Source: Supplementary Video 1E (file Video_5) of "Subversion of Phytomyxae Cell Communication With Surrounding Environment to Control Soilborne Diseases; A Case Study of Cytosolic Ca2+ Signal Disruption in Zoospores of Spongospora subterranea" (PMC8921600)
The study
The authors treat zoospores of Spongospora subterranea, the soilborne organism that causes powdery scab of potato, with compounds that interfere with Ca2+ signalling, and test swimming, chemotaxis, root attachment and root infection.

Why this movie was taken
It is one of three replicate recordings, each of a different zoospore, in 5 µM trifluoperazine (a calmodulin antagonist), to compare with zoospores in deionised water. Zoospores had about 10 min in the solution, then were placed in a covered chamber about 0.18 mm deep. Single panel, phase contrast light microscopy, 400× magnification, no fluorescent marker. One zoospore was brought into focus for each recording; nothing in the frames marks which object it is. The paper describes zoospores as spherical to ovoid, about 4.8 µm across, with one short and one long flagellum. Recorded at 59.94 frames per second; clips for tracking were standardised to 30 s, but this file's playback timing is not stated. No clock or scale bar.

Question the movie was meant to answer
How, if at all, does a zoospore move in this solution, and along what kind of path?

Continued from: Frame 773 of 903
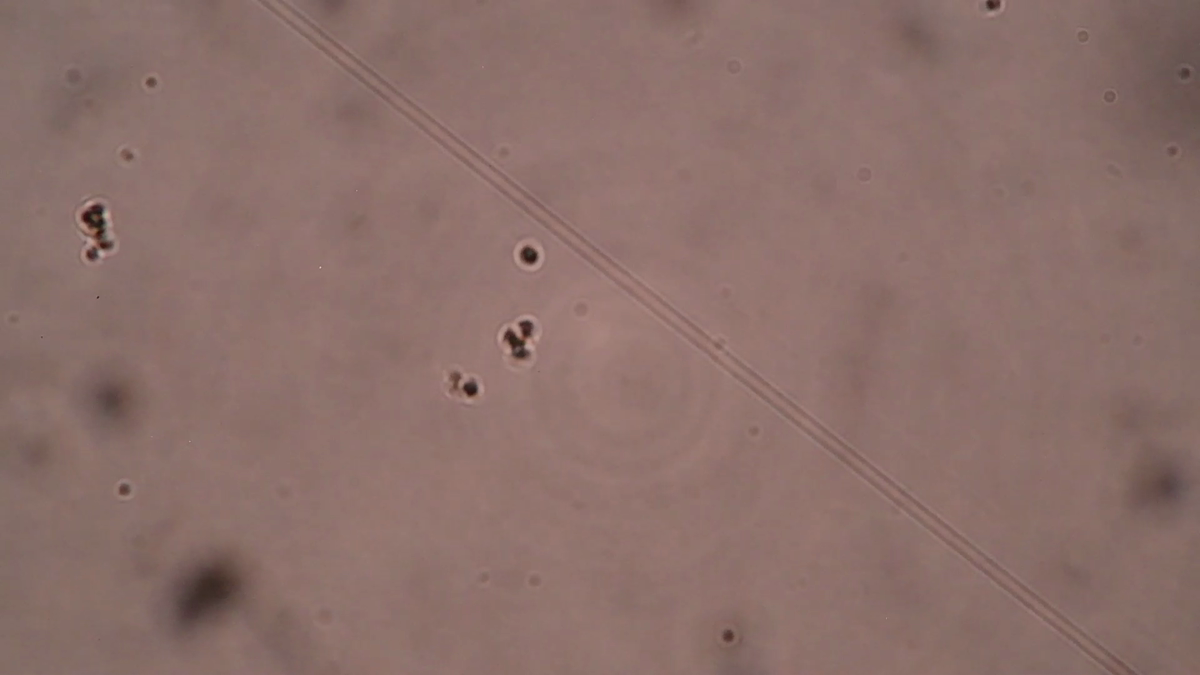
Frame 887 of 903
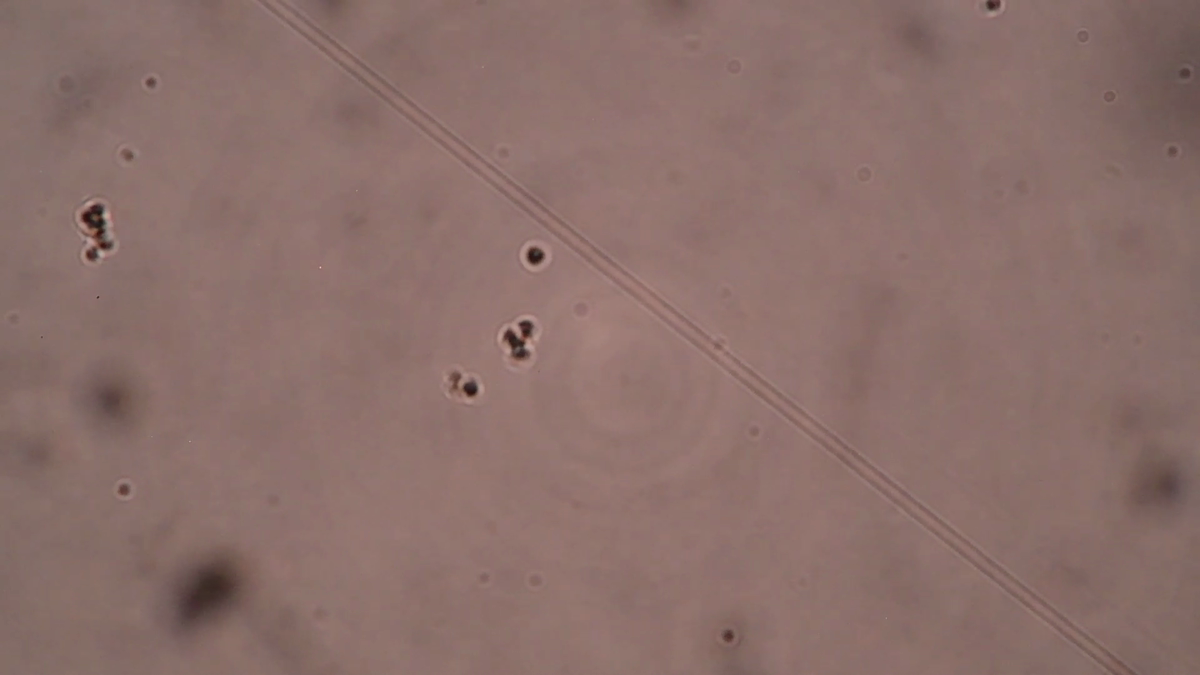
The zoospore's small nudge grows into one more run and then weakens to small shifts, so the drive still works but yields almost no travel. The cell moves about half of its diameter obliquely toward the double line by frame 793, slips back a little by 815 and recovers, staying near there to 830. It then dips about a third of a diameter toward the neighbouring cluster by 849, rests, makes another small shift near 873, and recovers part of the dip by 887 while the cluster stays fixed. This supports the frame 773 reading of renewed weak thrust.

If the file spans 30 s, the first run is several times thermal displacement, and over a quarter of a second the later shifts are still about twice thermal. The net shift, however, about a third of a diameter in 3.8 s, is little more than diffusion alone could give. The body turns from oval to rounder with a small pale centre as it dips, so it probably rolled again.

With the recording almost over, the path remains confined jerking. Poorly coordinated beating and a slack tether remain possible; calmodulin's role cannot be judged without the water controls.

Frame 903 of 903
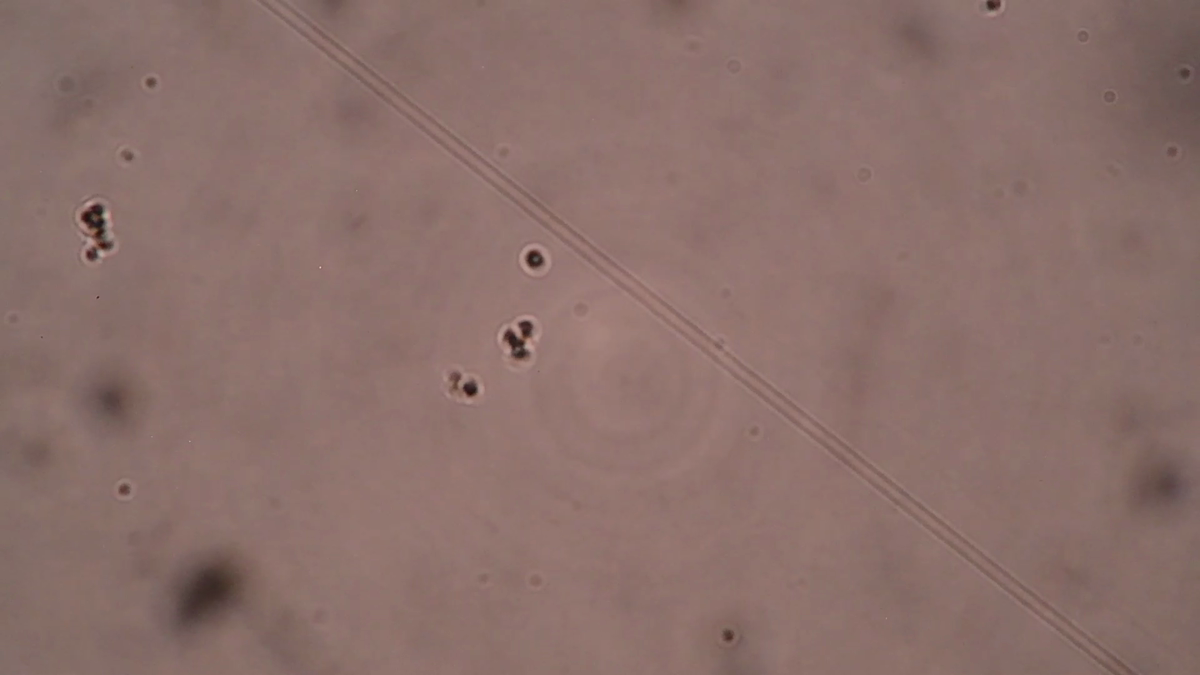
The zoospore ends the recording with one weak dip back toward the neighbouring cluster, not an escape. It shifts about a fifth of its diameter, apparently by about frame 892, and then stays close to that spot to the end while the cluster stays fixed. If the file spans 30 s, that is about 1 µm in half a second, only about twice the expected thermal displacement, so this step is weak evidence for flagellar thrust.

The pale centre becomes much clearer while the cluster looks almost unchanged, so the cell itself probably rolled, tilted or changed height slightly, rather than the focus moving.

Across the movie, the zoospore's larger, quicker runs still point to a working motor, but pauses and reversals keep it in one small patch without a persistent heading. Intermittent, poorly balanced beating or a slack flagellar tether could each explain this. Impaired calmodulin signalling is a plausible cause of the first, but only comparison with the replicates and water controls could support it.

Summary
A *Spongospora* zoospore swims when dynein slides the microtubules of its two unequal flagella, and in other flagellates Ca2+, through calmodulin and related sensors, tunes beat shape and steering [PMC4415241]. The presumed zoospore here, a phase-dark round to oval body without resolved flagella, stayed intact throughout. Times below assume the 903 frames span 30 s. By frame 115 (about 4 s) it had covered about five diameters of path within one small patch. It then alternated tight loops (157–199), a true lull (frames 374–412, 12–14 s), jerks, creep and reversals. Its quickest moves included a jump of almost one diameter across the patch (545–561, about 18 s) and a run of about 0.7 diameter in half a second (679–693, about 23 s). During 607–663 (20–22 s) it looped in one sense with a brief stall; during 715–769 it turned the opposite way. The last shifts (887–903) were near thermal size. It averaged about 4 µm/s along its path but finished about a quarter of a diameter from its start while the neighbouring clusters stayed fixed, so probable flagellar force produced almost no net travel.

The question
The movie answers this partly. The zoospore moves, but by irregular, confined loops and jerks with pauses and reversals rather than progressive swimming. Its centre stays within a patch about 1.2 body diameters across; 545–561 and 679–693 show fast moves, 157–199 and 623–663 tight loops, and 374–412 a lull. There is no stable orbit, long straight run or escape. In a clip assigned to water by file order, a zoospore swims round loops several body diameters wide and far faster. Two other clips assigned to trifluoperazine also show zoospores confined to about 1.2 to 1.5 diameters, but in one of them a second swimming body, probably another zoospore, crosses the field at roughly 50 µm/s on a wavy path. If that assignment is right, the solution does not stop every zoospore from swimming. Absolute speeds depend on uncertain playback timing and an assumed body size. Flagella are unresolved, so free but poorly coordinated swimming cannot be firmly separated from tethering, and this cell alone cannot show a trifluoperazine effect.

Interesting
1. The cell's root-mean-square displacement rises to about 2.4 µm in 1 s, then levels off near 2.6 to 2.8 µm at 2 to 4 s. A free swimmer or passive sphere would keep spreading, so a restoring constraint, such as a flagellum stuck to glass, is plausible. In the lull its jitter is thermal in size at short times but seems to spread less over half a second. Confidence is moderate for confinement and low to moderate for a tether. Non-stick coverslips and high-speed flagellar imaging would test it.

2. The pale centre and oval outline change without a consistent link to position, while the cluster looks unchanged. The body probably rolls, which would redirect thrust; a height change could mimic this. Confidence is moderate. Focus stacks or holographic tracking would separate them.

3. Thrust appears to vary in strength, and the turning sense reverses between 607–663 and 715–769. This could mean shifting balance between the two flagella, or the body flipping over. Confidence is low. Imaging both flagella while tracking, with drug washout and water controls, would test it.

